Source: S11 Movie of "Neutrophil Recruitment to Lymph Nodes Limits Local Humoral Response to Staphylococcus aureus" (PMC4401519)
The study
The authors use intravital two-photon microscopy in mice to follow neutrophils after Staphylococcus aureus or other antigens are injected in the skin near the inguinal lymph node, and test what neutrophils do to the local antibody response.

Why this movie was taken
It looks at the bone marrow of the skull (calvarium), far from the injection site, in living LysM-GFP mice. GFP (green) is strong in neutrophils and weaker in other myeloid cells. Evans Blue, injected intravenously, outlines blood vessels (red). The blue signal is not explained for this movie; elsewhere in the paper blue is second harmonic signal from collagen. Two panels: left, PBS-injected control; right, mouse injected with heat-killed S. aureus bioparticles. Imaging was done between 1 and 3 h after injection; the right panel is described as 2 h after. Z = 50 µm. The printed clocks run from 0 to about 33 min; 125 frames over this span is about 16 s per frame, although the caption says stacks were taken every 9 s. Scale bars 100 µm.

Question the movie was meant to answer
Does a local injection of S. aureus particles change where neutrophils are and how they behave in the skull bone marrow and its vessels, compared with PBS?

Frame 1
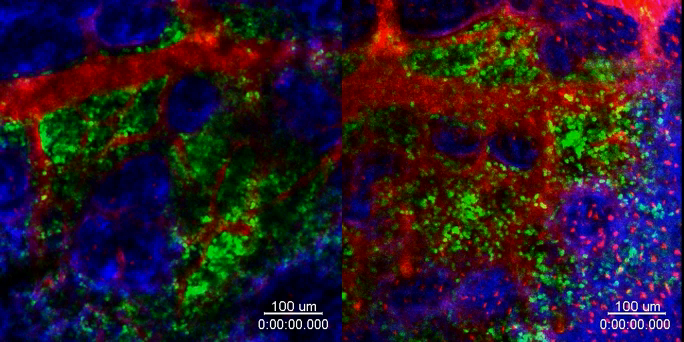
The bone marrow of the skull is a neutrophil factory and reserve, set in cavities between bone, whose collagen probably gives the second harmonic signal here. Neutrophils mature in the tissue between thin-walled sinusoids, which drain into larger venous channels. From other work, CXCL12 acting on CXCR4 holds them in the marrow, while G-CSF and CXCR2 ligands made at a remote inflamed site promote their exit across the sinusoidal wall (PMC6767022). The experiment asks whether particles injected in distant skin send a systemic signal that changes this reserve within hours.

In the PBS mouse, LysM-GFP cells crowd the spaces between Evans Blue-filled vessels. Only a handful overlap the broad channel, nearly all at its sharp borders: a well-stocked marrow with most cells outside the blood. In the bioparticle mouse, already about 2 h after injection, GFP-bright cells look more separate and scattered, and about two dozen overlap the main channel, many over its centre. These could be mobilizing or circulating neutrophils, but the 50 µm depth may superimpose cells above or below the vessel. Evans Blue, which binds albumin, is also more diffuse between vessels, suggesting leakage or simply longer dye circulation. Dye-positive spots within bone may be osteocyte lacunae. Since these are different mice and fields, one frame cannot establish a response; cell movement must be followed.

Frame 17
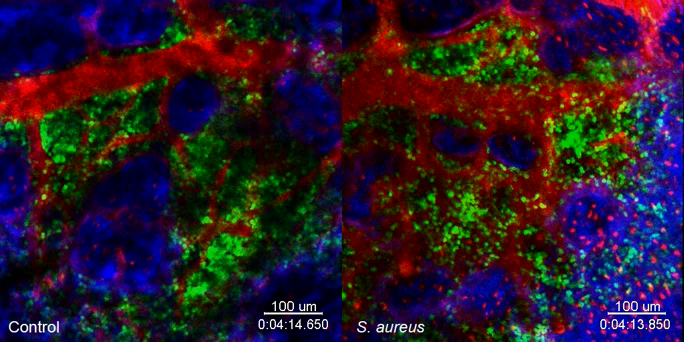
In the bioparticle mouse, LysM-GFP cells keep turning over along the blood vessels while the reserve between them stays stocked. Over the main channel and the vessel beside the densest cluster, many GFP-bright cells occupy a place in one frame and are gone in the next, about 16 s later, as cells carried or rolling in blood would do. Others stay: one creeps roughly 15 µm down the vessel beside the cluster in under three minutes, so adhesion or crawling occurs alongside faster passage. Somewhat fewer cells overlie the channel than at the start. The frames are too far apart to tell whether the passing cells have just left this marrow or arrived from elsewhere in the circulation, and no wall crossing can be followed.

In the PBS mouse, the neutrophils stay packed in the same pockets against the sinusoids, and almost nothing of this kind happens in its vessels: the centre of the channel remains nearly free of GFP-bright cells. A dark gap near the branch point becomes sharper and some fine vessels clearer, probably because the imaged depth shifted a little. Neither marrow empties. Evans Blue between the vessels does not clearly increase, so any leakage probably predates this interval.

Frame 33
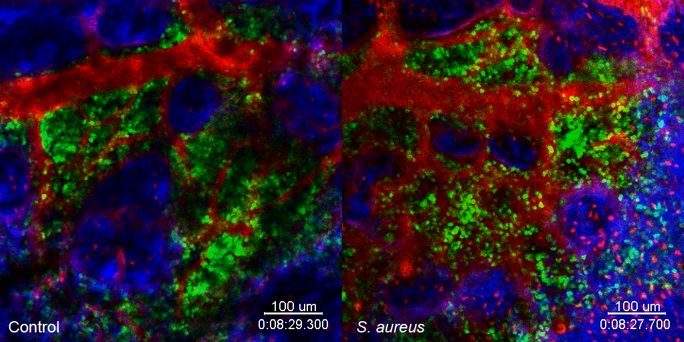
The control marrow's main channel changes its blood content abruptly while its neutrophils stay where they are. At about 5:45 much of the lumen loses over a third of its Evans Blue within half a minute, leaving a brighter stream near the branch point; it stays dim for a couple of minutes and begins a slight recovery at the end. The LysM-GFP cells beside it and the bone signal show no matching step, so a depth shift does not explain this. Streams from different tributaries, carrying different proportions of dye-bearing plasma and red cells, could run side by side. Neutrophils lining the sinusoid beside the large pocket barely move, as expected if retention signals such as CXCL12 dominate.

In the bioparticle mouse, the channel's dye is steady but its cells are not. Roughly half of the GFP-bright cells over the channel's centre are still in place one frame later and the rest have been replaced, so stationary and passing cells share the vessel. The vessel beside the densest cluster carries the same rapid turnover. Between vessels, loose cells also rearrange more: over these four minutes they lose about a fifth of their fine pattern, against about a twentieth in the control pocket. No crossing of the wall can be followed, so mobilization remains unproven.

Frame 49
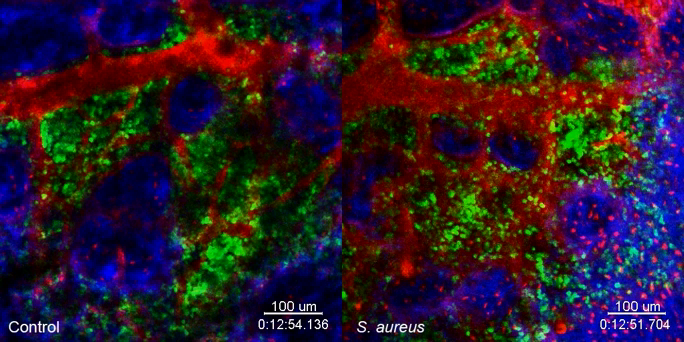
The control marrow's channel refills with dye-rich blood and then dims again, while its neutrophil reserve holds. Evans Blue climbs slowly until about 12:30, then falls by about a quarter along the middle of the lumen within half a minute. The packed pocket, its bright margin cells and the bone signal do not step with it, so this again looks like changing blood content, perhaps the competing tributary streams suggested earlier, rather than a change of depth. The dark gap near the branch point persists, so it is probably a fixed structure, such as tissue between joining vessels, rather than a passing cell. LysM-GFP cells remain scarce in the channel.

In the bioparticle mouse, LysM-GFP cells continue to appear and disappear along the channel and the vessel beside the densest cluster from one frame to the next, although fewer sit over the channel's centre than in the first four minutes (about 5 against 8 per 10,000 µm²). The dense clusters hold, and loose cells between the vessels keep changing arrangement, which fits local crawling in a marrow altered before recording began. No cell can be followed across a vessel wall, and the dye outside the vessels does not clearly increase.

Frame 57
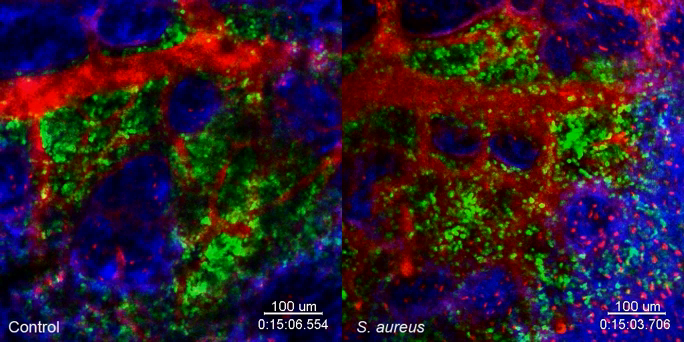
The control marrow's blood supply changes over these two minutes while its neutrophil reserve stays put. Evans Blue brightens at one end of the channel, where a sinusoid joins beside the large pocket, draws back, and then extends toward the branch point, pushing against a dimmer stretch until most of the lumen is bright. The adjoining sinusoid brightens too, while the pocket and its margin cells stay sharp and in place, which again favours changing blood content over depth. At the roughly 0.2 mm/s measured for red cells in mouse skull sinusoids (PMC7156750), blood would cross this length in about two seconds, so the much slower spread probably reflects a shifting balance of tributary inflow, or sluggish flow with uneven red-cell packing, rather than one bolus travelling by.

In the bioparticle mouse, the channel's dye stays even and dense clusters persist. LysM-GFP cells still replace one another between frames along the channel and the vessel beside the densest cluster, a traffic almost absent from the control vessels. Its source cannot be told, since no exit through a wall can be followed, and the control's dye change gives no sign of mobilization.

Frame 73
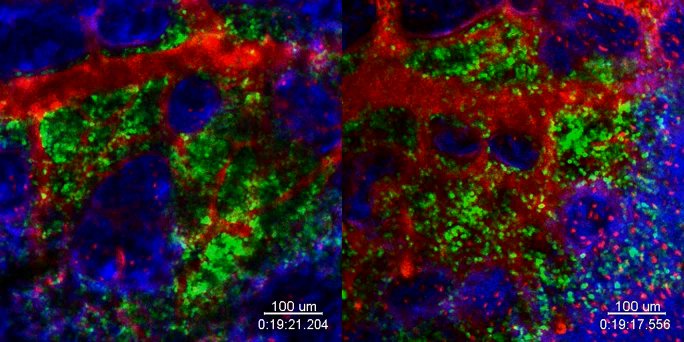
The control marrow's channel switches again between dye-rich and dye-poor filling, while its neutrophil reserve stays in place. Evans Blue stays fairly bright, with small fluctuations, for more than three minutes. Within the last minute a dim band spreads through the lumen, sparing the stretch near the branch point and a thin rim where the sinusoid joins beside the pocket. Neighbouring LysM-GFP cells keep their positions and sharpness, so this favours changing blood content over a depth shift. Probably inflow from different tributaries runs in layers, with plasma-rich blood along the wall and more red cells in the dim band, though this cannot be tested here. Its return, in a PBS mouse, suggests normal variation in marrow flow.

In the bioparticle mouse, the channel's dye shows no comparable swing, but LysM-GFP cells use the vessel in two ways. Most of the changing cells are seen over it only once, as expected of cells passing with the blood. One instead appears between two frames at about 16:40 and then creeps roughly 20 µm over two minutes to the edge of the field, as a cell that arrests and crawls on the wall would do; it could also lie just outside. Loose cells between the vessels shift by small distances while the clusters persist. Traffic and local motility therefore continue without visible depletion, and no entry into blood can be followed.

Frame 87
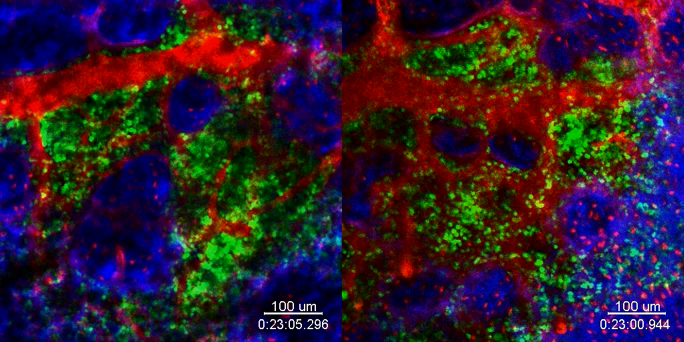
The control marrow's vessels refill with dye-rich blood over about three minutes, while its neutrophils stay put. The channel lumen is still dim half a minute in, then Evans Blue brightens in patches and climbs gradually to fill most of the width, leaving a darker streak near the wall at one end. By the end, the sinusoid beside the large pocket has brightened too. Tributary layering alone does not easily explain such a shared rise; it probably also involves slower flow or fewer red cells displacing dyed plasma across connected vessels. A slight focus change adds to it, because the bone and GFP signals also rise a little, although the pocket's margin cells remain sharp and in place.

In the bioparticle mouse, the channel's dye stays even. LysM-GFP cells again come and go between frames along the channel and the vessel beside the densest cluster, loose cells between vessels shift locally, and the dense clusters persist. The reserve is not visibly draining, and no cell can be followed from it into blood, so the vessel traffic could be cells already circulating.

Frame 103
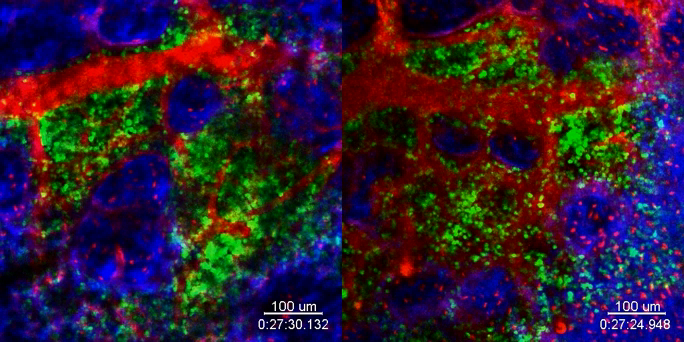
Both marrows keep their neutrophils through these four and a half minutes. In the PBS mouse, Evans Blue keeps the channel well filled, with only patchy fluctuation, so the dye-rich state outlasts its refill. Early on, a short vessel at the edge of the small bone island, which had dimmed, refills with dye within about half a minute, while its neighbours and the adjacent cells do not step; local flow has probably returned there. Over the same period the large bone island becomes better defined, with more dye-positive spots, probably lacunae. Since bone cannot remodel this fast, a small depth shift probably contributes to that slower change; dye seeping into the bone could add to it.

In the bioparticle mouse, the vessel beside the round bone island shows arrest and passage side by side. One GFP-bright cell has kept the same place there since the recording began, and others stay for many minutes, far too long for free flow; they could be adherent or just outside the wall. Upstream or downstream of them, along the vessel beside the densest cluster and over the channel, other cells are replaced from frame to frame. Loose LysM-GFP cells still shift locally around persistent clusters. No crossing can be followed, so vessel traffic without measurable loss from the reserve remains the best reading here.

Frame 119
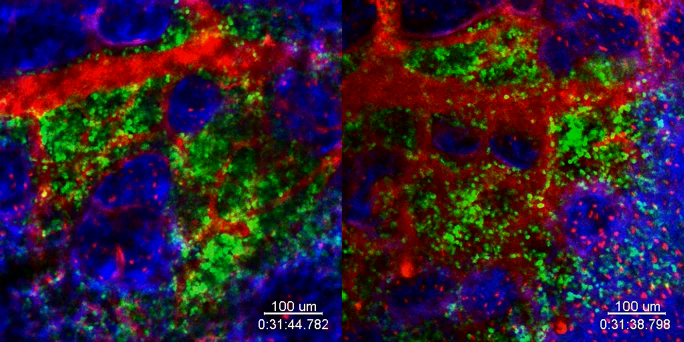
Neither reserve empties as the recording nears its end. In the PBS mouse, the neutrophils bordering the large pocket stay in place while Evans Blue shifts among nearby vessels: the sinusoid along its side dims gradually, fine vessels threading through and beneath the pocket brighten, most strongly around 30 min before partly fading, and the channel stays bright but turns patchy. Opposite changes in adjoining vessels could mean redistributed flow. A small depth change could also bring the pocket's capillaries into view while losing the sinusoid, and the frames cannot separate the two.

In the bioparticle mouse, the stream of LysM-GFP cells along the vessels goes on at about the rate seen at the start. Cells over the channel and beside the densest cluster are largely exchanged between frames, while a few beside the round bone island hold their places. Lacunae in that bone keep the same dye contrast, so depth is steady and the exchange is not a focusing effect. Loose cells still change position locally around persistent clusters. The scattered arrangement and the traffic were present from the first frames; if the particles caused them, they did so before recording, and these two mice alone cannot show that.

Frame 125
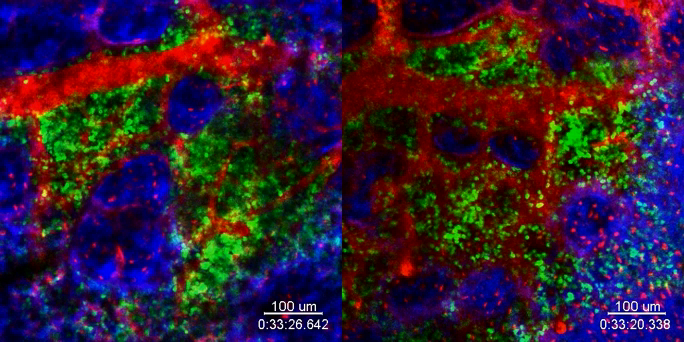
In the bioparticle mouse, LysM-GFP cells keep passing along a vessel while the marrow reserve stays in place. The vessel beside the densest cluster always holds a loose file, but its members are mostly different in each frame. Several show as thin streaks or strings of beads along the vessel's axis, as a cell moving while the stack was collected would appear, so this is probably slow flow or rolling rather than a standing row of adherent cells. Near the round bone island, one bright cell still occupies the place it has held for the whole 33 min, so it is firmly attached or just outside the wall. Spots over the main channel also differ from frame to frame. The 50 µm depth cannot separate cells inside the wall from those just outside, and none is seen crossing it, so release into blood remains unproven.

In the PBS mouse, the channel's Evans Blue becomes slightly more even, few GFP-bright cells overlie it, mostly at its edges, and the pocket's neutrophils stay put. More cells travelling in the bioparticle mouse's vessels would fit neutrophils mobilized into the circulation without visible depletion of this reserve, but differences between two single mice could also explain it.

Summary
The skull marrow produces and stores neutrophils between sinusoids that drain into larger channels. From other work, CXCL12–CXCR4 signalling retains them, while G-CSF and CXCR2 ligands from remote inflammation promote exit (PMC6767022). In the PBS mouse, LysM-GFP cells stay packed in the same pockets from 0 to 33 min, and few overlie the channel, mostly at its edges. In the bioparticle mouse, GFP-bright cells are already looser at 0 min, and a traffic of cells runs along its vessels throughout: over the main channel and the vessel beside the densest cluster, cells seen in one frame only are about eight times as frequent as in the control's vessels. Among them some stay for minutes, one beside the round bone island for all 33 min, and one creeps about 20 µm near 17 min. Cells between the vessels also rearrange faster than in the control. The dense clusters persist, so no large release is visible. Evans Blue in the control channel dims abruptly at about 5:45, 12:40 and 18:50, brightens near 14:50, and refills by 23 min, without matching steps in the cells or bone, so blood content changed. Underneath, all the control's signals rise slowly, a drift in depth or brightness. The bioparticle mouse's channel stays evenly filled with dye, and dye between its vessels does not clearly increase.

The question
Partly. Compared with PBS, the bioparticle mouse has more neutrophils in or over its marrow vessels, and these cells exchange rapidly, with a minority arrested or crawling; the difference is there at 0:00 and lasts to 33:20. It follows the paths of the vessels: cells seen in one frame only are equally frequent between the vessels of the two mice. This fits neutrophils mobilized into the circulation. However, the difference was present when recording began, no cell can be followed across a vessel wall, and neither reserve visibly shrinks, so the passing cells may have come from elsewhere in the body. The 50 µm depth cannot separate cells inside vessels from those just outside, and slow sampling cannot follow free-flowing cells. With one field per mouse, different anatomy or flow could also explain the contrast.

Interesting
1. The control channel's Evans Blue switches within about half a minute between states that last minutes (5:45, 14:50, 18:50) beside stationary neutrophils. Tributary inflow or red-cell packing may vary; I am fairly confident that it is not depth, because bone and cell signals do not step with it. Fast line scans with labelled red cells and an inert plasma dye would test the cause.

2. Dye-positive spots fill the bioparticle mouse's bone steadily from the start, but gain contrast and number in the control's bone islands through the recording. If they are osteocyte lacunae, dyed albumin may be reaching the bone's fluid spaces; a small dye placed on mouse skull does enter the fluid around osteocytes (PMC5655444). I am fairly unsure: the bone signal rises too, and some structures fade and return, so drift contributes. Osteocyte labelling, fixed-depth stacks and timed dye injections would help.

3. Evans Blue lies more diffusely between vessels in the bioparticle mouse from 0:00. Its sinusoids may be leakier, easing neutrophil exit, or simply denser or blurred by depth. My confidence is low. Imaging the same mouse before and after injection, with dextrans of different sizes and an endothelial label, would separate these.

